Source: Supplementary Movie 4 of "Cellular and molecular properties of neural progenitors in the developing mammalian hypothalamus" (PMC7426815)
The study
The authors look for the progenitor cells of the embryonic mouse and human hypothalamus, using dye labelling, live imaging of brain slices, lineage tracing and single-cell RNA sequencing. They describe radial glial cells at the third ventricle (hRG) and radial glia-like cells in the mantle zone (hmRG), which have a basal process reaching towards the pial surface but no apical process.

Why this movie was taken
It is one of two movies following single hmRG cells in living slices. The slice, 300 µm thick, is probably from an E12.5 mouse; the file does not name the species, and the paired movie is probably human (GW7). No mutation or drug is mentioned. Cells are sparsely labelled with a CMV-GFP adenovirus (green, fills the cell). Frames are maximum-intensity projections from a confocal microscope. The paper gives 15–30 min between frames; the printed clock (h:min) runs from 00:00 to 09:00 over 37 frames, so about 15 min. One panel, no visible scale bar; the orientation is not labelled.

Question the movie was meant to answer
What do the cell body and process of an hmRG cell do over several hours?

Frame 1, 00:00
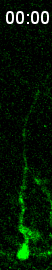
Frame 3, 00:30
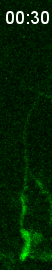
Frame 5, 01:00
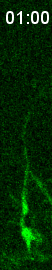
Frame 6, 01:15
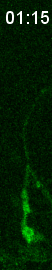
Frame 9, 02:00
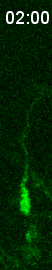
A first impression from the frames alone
The hmRG soma advances in several swell-then-follow steps over about four hours before it rounds, not in one pre-mitotic jump. Seen: the soma leaves its starting place by 00:45-01:00. A dilation gathers in the fibre ahead (01:00-01:15), the soma merges with it by 01:45, creeps with a smaller swelling around 02:15-02:45, and moves again at 03:45-04:00 as it rounds. The distal bend stays nearly in place, so the cell travels up its own fibre. Known: mitotic somal translocation in cortical basal radial glia is a rapid move just before cytokinesis, whereas a swelling ahead of the nucleus is typical of migrating neurons. Inference: a mantle progenitor may use a neuron-like saltatory cycle in interphase, then a rounding-linked move before division. That would shift the division site by several soma lengths and spread progenitors through the mantle.

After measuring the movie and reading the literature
Hypothalamic progenitor moves in steps hours before dividing
One mouse brain progenitor cell moved about 60 micrometres along its own fibre in separate steps over four hours, with its largest step following a swelling in the fibre ahead, and most of the travel came before it rounded up to divide.

Whether this cell was in interphase, and whether nucleus or centrosome led, cannot be tested with cytoplasmic GFP. What follows is movement only.

Radial glia-like cells in the hypothalamic mantle are said to jump along their basal fibre just before dividing. In this mouse cell the advance was not one event. The soma stayed still for half an hour, moved about 12 µm between 00:30 and 00:45, slowed, moved about 18 µm between 01:30 and 01:45, crept about 16 µm over two hours, then moved about 8 µm as it rounded at 04:00; two bodies separated at 04:15. Travel was about 60 µm by the scale bar of Supplementary Fig. 2b. Drift at the steps was below one pixel, but it could explain about a quarter of the creep.

Before the largest step the share of signal in the fibre ahead rose from 0.24 to 0.40, then jumped to 0.69 as the soma arrived. That is one clear swell-then-follow cycle. Thickenings were there from the start; the first step overlaps a dim neighbour; the swelling at 02:15–02:45 is not secure; the last move has none.

Across three hmRG cells, a swelling preceded soma movement in two, and several steps appeared in one. In human Movie 3 a distal swelling forms at 2–4.5 h and the soma moves up at 5–6 h, hours before rounding at about 13.5 h. Yet that cell made a single step, no basal move on rounding, and its swelling shifted back towards the soma before they met. Movie 8's hmRG shows no obvious swelling. Mantle progenitors in Movies 5 and 6 divide without such travel.

The paper pictures this cell's long advance with arrows, but its legend says directly before division and its text gives a mean of 43.54 min. It also places the centrosome in a varicosity and suggests a role in translocation. It does not describe the steps in the passages read.

The parts are known. Human cortical oRG migrate before a separately defined jump at rounding, and migrating neurons fill a dilation that the nucleus then enters. Cortical mitotic translocation is reported as independent of the centrosome. A neuron-like early phase in hmRG cells is therefore a reasonable inference, not a finding. I rate this a new case of a known kind: one well-measured cell, with partial support from one human cell and none from a third.

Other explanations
1. One prolonged mitotic somal translocation, as the authors label it: about 0.17. For: it ends in rounding and division, and their length rule starts at the onset of translocation. Against: their mean duration is 43.54 min, while this takes about 3.5 h; in Movie 3 the move precedes rounding by hours.
2. Two cells in projection (dim neighbour at row 235, or another at row 205): about 0.08. For: maximum projection, dim neighbour persists. Against: the rear bright body vanishes in the same interval that the front one brightens, leaving one body of 182 px against 161–166 px before. No z-stack to settle it.
3. Drift, focus or display scaling: about 0.03 for the steps; drift could supply about a quarter of the slow creep. Brightness varies between frames.
4. A cell delaminating from the ventricle: about 0.02. For: faint line under the starting soma. Against: the overview puts the cell in the mantle, away from the dashed ventricle line.

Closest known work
Nearest opened: PMC7467727, human cortical oRG. MST is defined as a jump of at least one cell diameter at 20 µm/h or more coinciding with rounding; migration over about 16 h before it is measured separately. Same: travel before division separate from the mitotic jump. Differs: cortical cells in dissociated culture; no swelling in the passages read.
PMC6710321 (opened): review; MST is rapid, just before cytokinesis, dependent on myosin II/ROCK and independent of centrosome movement; varicosities of the basal process in M phase.
PMC5532600 (opened): review of migrating cortical neurons; a dilation forms, the nucleus enters it, the cycle repeats. Same order; postmitotic cells.
PMC7426815 (source, opened).
Left as new: the time course of steps and swelling in one mouse hmRG cell, with the swelling order also in one human hmRG cell. From memory only, not found by search: later work separating interphasic and mitotic translocation in human basal radial glia.

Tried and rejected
Drift as the cause of the steps; two-cell overlap by blob areas; saturation, brightness and duplicated frames (no zero differences). Automatic distal-bend tracking was noisy and was not relied on. A third swell-follow cycle at 02:15–02:45 not upheld. General multi-step behaviour of hmRG cells not upheld (1 of 3). Movie 8 judged by eye from sampled frames only.

